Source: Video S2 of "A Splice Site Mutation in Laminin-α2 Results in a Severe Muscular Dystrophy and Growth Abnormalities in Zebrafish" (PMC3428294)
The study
The authors study a zebrafish line from a chemical (ENU) mutagenesis screen that carries a mutation at a splice site of lama2. This gene encodes laminin-α2, an extracellular matrix protein of muscle; defects in the human gene cause a congenital muscular dystrophy (MDC1A). They examine the fish's movement, muscle, brain and eyes.

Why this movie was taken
It is the mutant half of a touch-evoked response test; Video S1 is the wild-type counterpart. One lama2 mutant fish is filmed in a dish, and its tail is touched with an insect pin (the long dark rod). Images are time-lapse frames from a Nikon SMZ1500 microscope with a SPOT camera, in greyscale with no fluorescent marker. There is a single panel. The caption gives the age as 5 days post fertilization, but the methods say 3 days. No clock or scale bar is visible in the frames seen, and the frame interval is not stated. The fish was identified from the file number and caption; no label in the frames confirms the genotype.

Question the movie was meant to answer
How does a lama2 mutant fish respond to a touch on the tail, and how does it move afterwards?

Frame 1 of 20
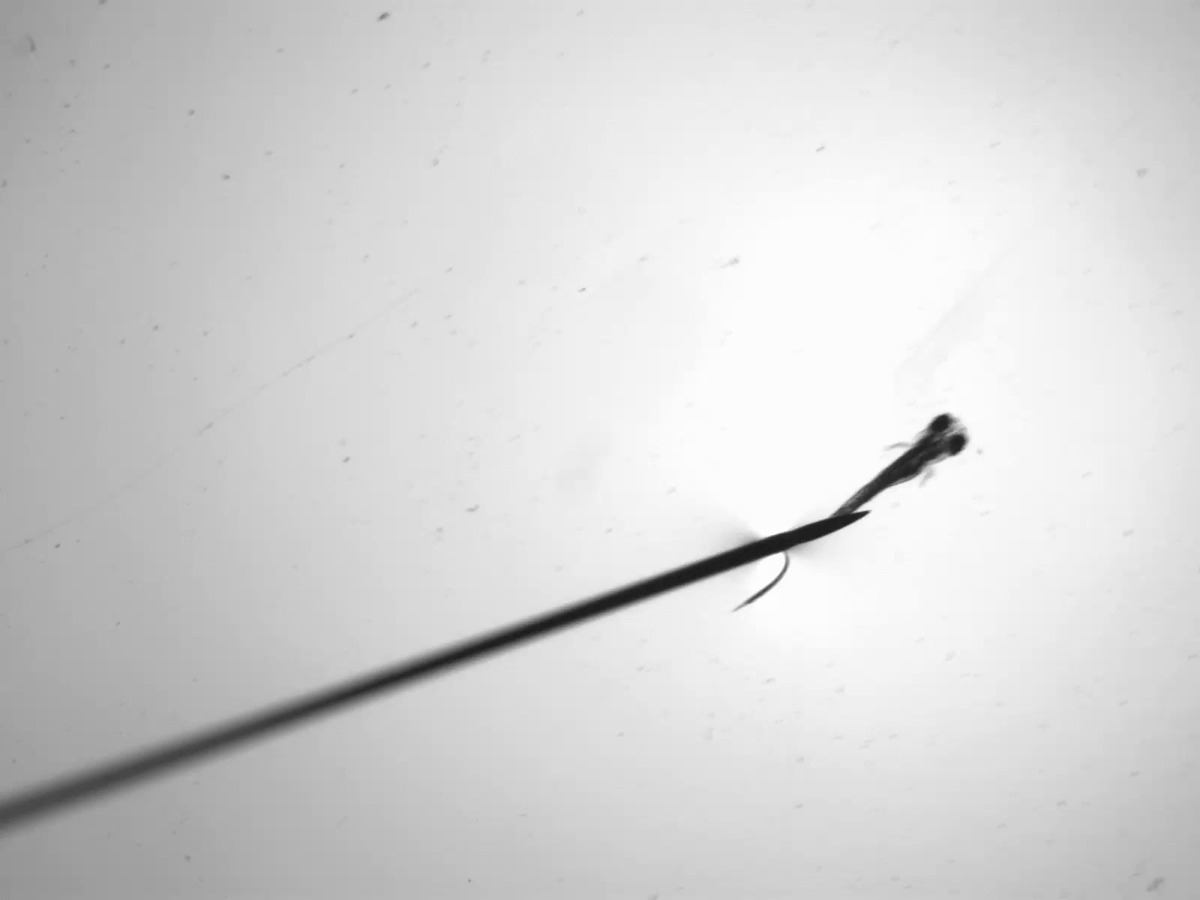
The system is a zebrafish larva's escape circuit and the trunk muscle it drives. In wild-type larvae, touch on the tail excites sensory neurons in the skin (Rohon-Beard cells, later joined by dorsal root ganglion neurons). Their signal reaches spinal interneurons and hindbrain reticulospinal neurons, including the Mauthner cells. Motor neurons then contract the myotomes on one side, bending the body within milliseconds, before left-right alternating contractions drive swimming. Each contraction pulls on the myosepta, where muscle fibres end. There laminin-α2 in the extracellular matrix binds dystroglycan and integrins on the fibre membrane, anchoring the fibre under load. In other lama2-deficient zebrafish, fibres form and contract but detach from these ends (PMC7364686). The test therefore asks whether touch still triggers a response, and whether the muscle can turn it into sustained swimming.

Here the larva lies back-up, an eye on each side of the head and the pectoral fins held out, with the pin crossing its trunk and tail. The front of the body is nearly straight, and the hook in the tail beside the pin is probably not muscle activity: it begins at the shaded spot where the pin dents the water surface, which bends the light. The wild-type fish's tail shows the same hook beside such a dent while its head and tail tip stay put. A real bend or a push is not excluded, and one frame cannot prove that the pin is touching the skin.

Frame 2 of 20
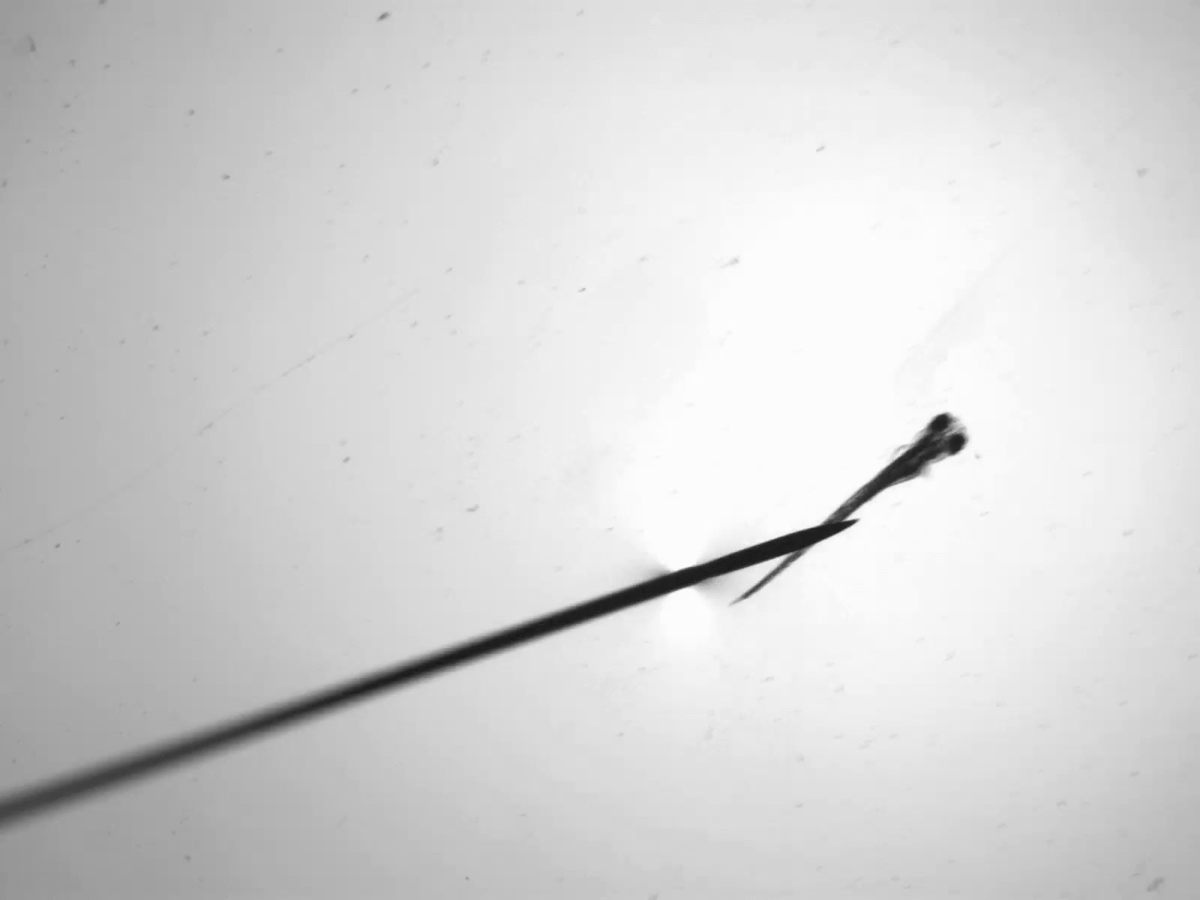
The larva has not yet made a visible escape: its head is where it was and its tail tip has shifted by only about 2% of body length. The middle of the tail now looks straight, but as the pin drew back slightly, the dent it makes in the water surface moved away from the tail. The hook was therefore probably refraction, because a contraction strong enough to make it should have swung the tip as well. If so, the myotomes have neither contracted nor relaxed in any way we can see. A small push by the pin, with the tail springing back, remains possible.

A wild-type escape would normally begin with a strong bend and then alternating contractions that carry the fish away, though an unknown frame interval could hide brief beats. The pectoral fins now lie closer to the body, so fin motor neurons may be active. Larvae keep the fins still during fast escape swimming (PMC3281131), but the wild-type fish also folds a fin while its body is at rest, so this need not mark the start of an escape. Nothing here yet separates failed sensing from weak muscle, or shows fibres detaching.

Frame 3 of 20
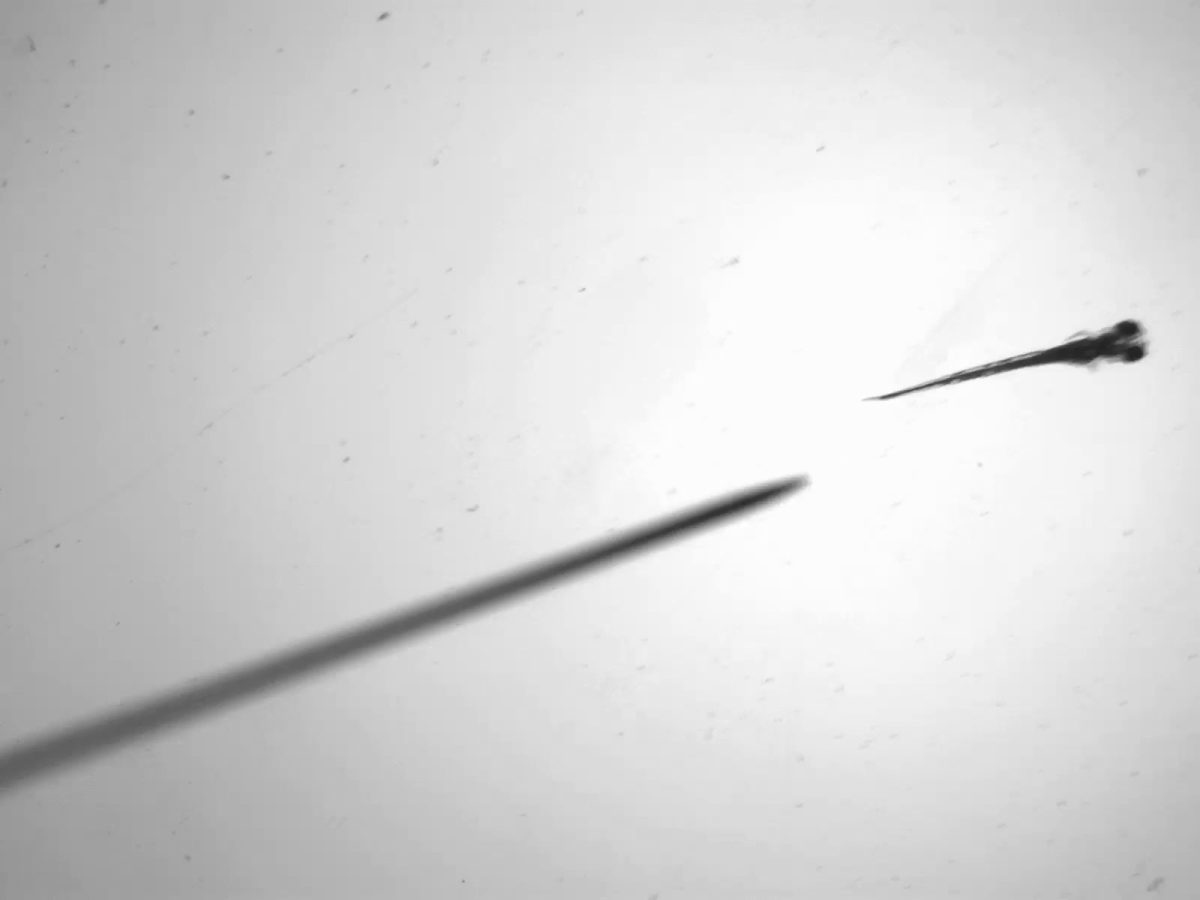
The larva has now propelled itself forward, so its spinal circuit can drive the trunk muscle and enough fibres remain anchored to turn contraction into thrust. Its head has advanced about 0.7 body length, and its heading has swung roughly 25-30° to its right. The pin pulled back the opposite way and lifted out of focus, so it did not drag the fish along. A final push or water stirred by the pin could have contributed, but headfirst travel with a turn fits a bout of swimming better.

This weakens the idea that the mutant cannot sense touch or cannot contract, although the timing of contact remains uncertain. The body is again nearly straight, so the left-right contractions that probably drove the movement fell between frames or have ended. Some fibres may still have detached: remaining fibres could power a short bout, and the real test is whether swimming continues.

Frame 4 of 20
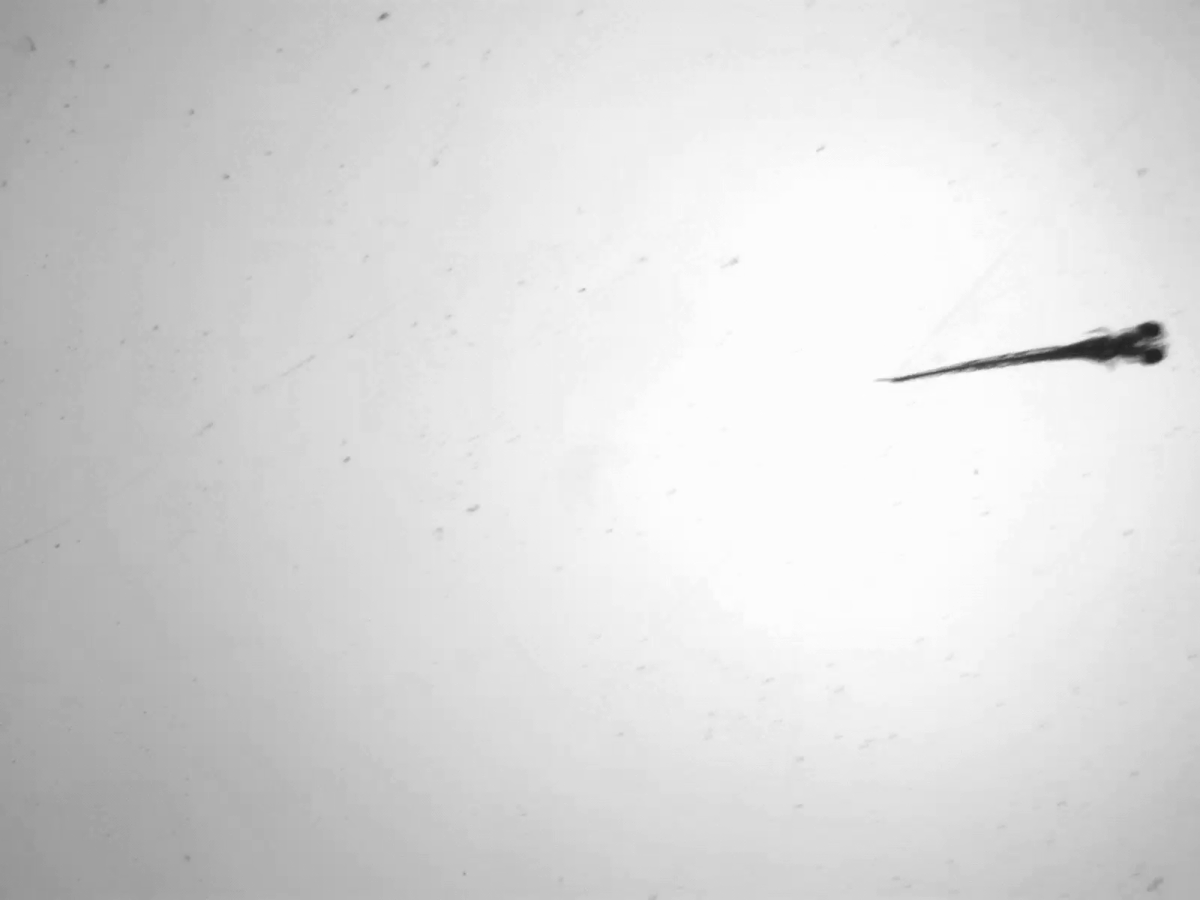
The larva's escape bout has nearly ended. It moved forward by less than a tenth of a body length, against about 0.7 in the previous interval, while the pin was withdrawn completely. The body stayed almost straight and turned only about 4-5° further to its right, mostly because the tail swung toward its left while the head held its line. That fits a glide with leftover rotation, or one last weak tail beat; at this size, water drag stops a larva soon after its myotomes stop contracting.

If frames are evenly spaced, the muscle is no longer producing much thrust. Early weakness, from fibres losing their anchorage at the myosepta, could cut the bout short. But the spinal circuit may simply have switched off, as healthy larvae also swim in brief bouts. Only a comparison with wild type, or a repeat touch, could separate these.

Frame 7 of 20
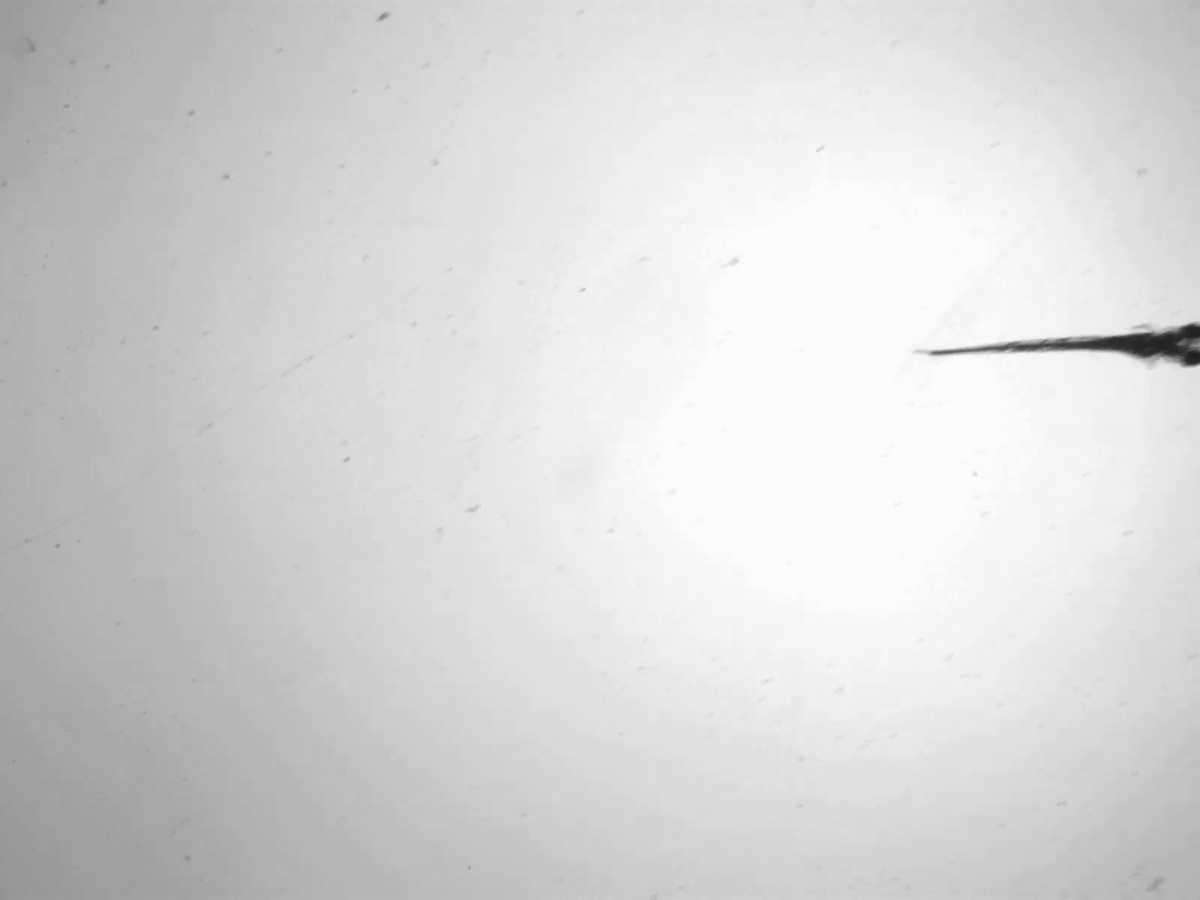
The larva's motor circuit has switched back on briefly after a pause, producing a second, much smaller forward movement with no pin in view. The first bout had indeed ended: the fish was almost still just after the last note. It then advanced headfirst by about 0.15 body length in one step, turned roughly 6-8° further to its right, and stopped again. A leftover glide would slow steadily rather than stop and restart, so fresh contraction is more likely, although stirred water could have helped.

The pectoral fins opened around this step and then folded partly back, which suggests that fin muscle is active too. In wild-type larvae, fins often beat during slow swimming, so this may be a gentle, spontaneous bout. Weak myotomes could also explain the short distance, but small bouts are normal in healthy fish. The straight body shows no lasting bend, and the head now reaches the edge of view, limiting further tracking.

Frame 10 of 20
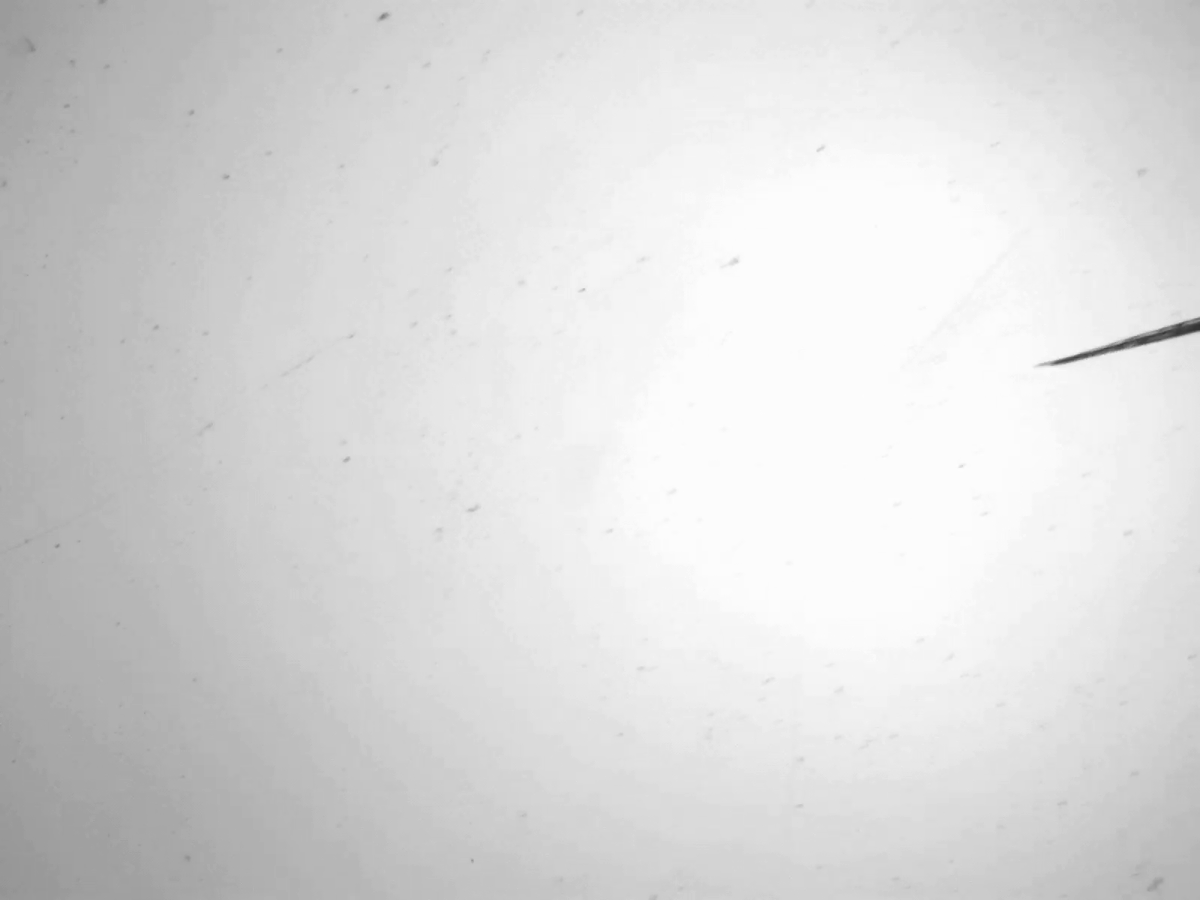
The larva's spinal circuit is driving another swimming bout, and this time a tail beat is caught directly. The fish first moved ahead and turned about 15-20° to its left, reversing its earlier rightward drift. Its body then formed an S, concave to the right in the trunk and to the left near the tail tip, and the blurred tip shows fast motion within the exposure. With no pin in view, a push cannot explain these opposite bends. They fit a wave of alternating left and right myotome contraction travelling tailward, which supports the earlier inference that undulation provided the thrust.

By the current frame the tail is straight again and has advanced a further 0.15-0.2 body length or so since the turn. Motor neurons on both sides, and enough anchored fibres, therefore still work after the first escape. Stamina remains uncertain: the bouts are short, but the head and front trunk have left the view, and visible bending does not measure force or exclude partial fibre detachment.

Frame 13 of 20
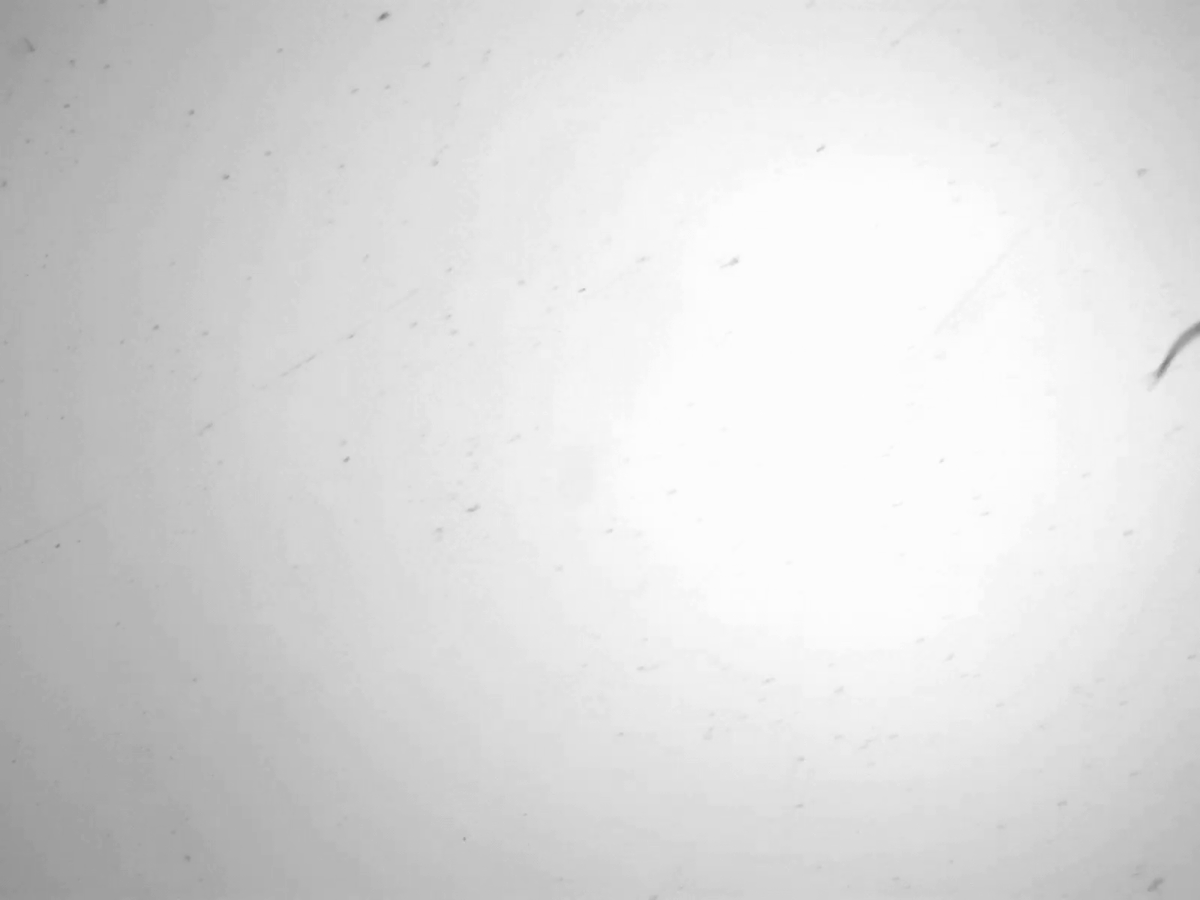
The larva keeps moving, pauses, and then its spinal circuit starts another bout, so the previous one did not exhaust its swimming muscle. The straight tail first slides ahead by about 0.15 body length, as far as the small separate step made soon after the escape. A glide would be slowing by now, so another beat hidden between frames is as likely as coasting. The tail then hardly moves for one interval. It next advances again by about a quarter of a body length at the tip, this time bent toward the fish's right, with a soft, blurred tip that suggests motion during the exposure.

Right-side tail myotomes have probably shortened while those on the left relaxed. Water drag on the trailing tail could add to the bend, especially while the hidden trunk is turning. No pin is in view to push it, so a self-driven beat is the best explanation.

This stop-and-go pattern supports central pauses between bouts over complete muscle failure, since the muscle works again after resting. It does not exclude weakness: fewer anchored fibres could still shorten each bout, and with only the tail visible, neither force nor total distance can be judged.

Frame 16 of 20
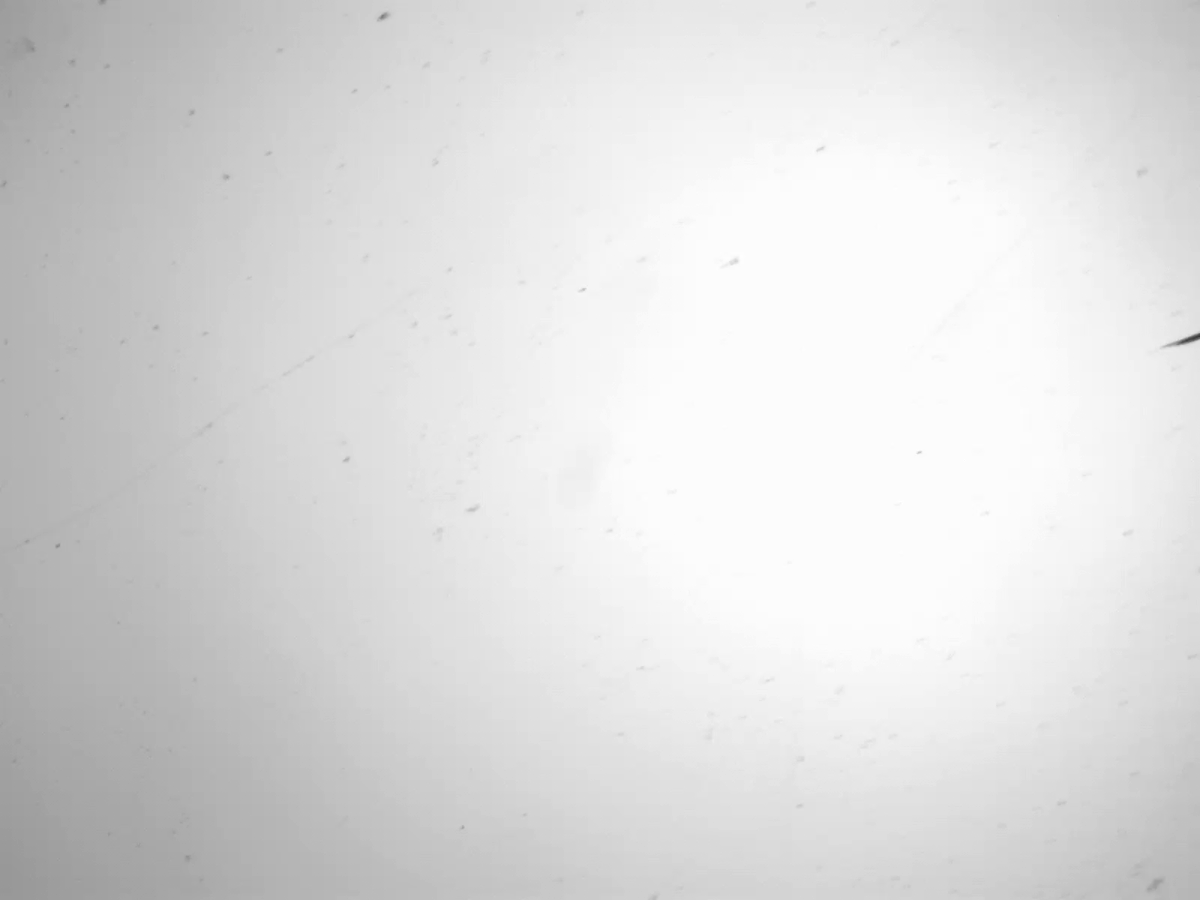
The larva finishes its tail beat and goes quiet again, so the bend to the right was probably a passing contraction and not a lasting contracture. The tail first straightens and turns sharp, which fits relaxation of the right-side myotomes, helped by notochord recoil or left-side contraction. Straightening carries the tip slightly backward, which is a change of shape and not lost ground.

The tail then moves ahead by about a tenth of a body length, with the tip curved faintly to the fish's left. The resting fish carried a similar slight curve at its tip soon after the escape, so this is no sign of an opposite beat and may be the posture of the flexible tail fin. A particle in the water drifts the opposite way, so current is an unlikely cause of the advance. Over the last interval the tip straightens but barely moves, so the larva has stopped.

The mutant thus repeats start-stop swimming with little travel per bout. Weak fibre anchorage might explain that, but normal pausing would look similar, and the hidden trunk could still be active.

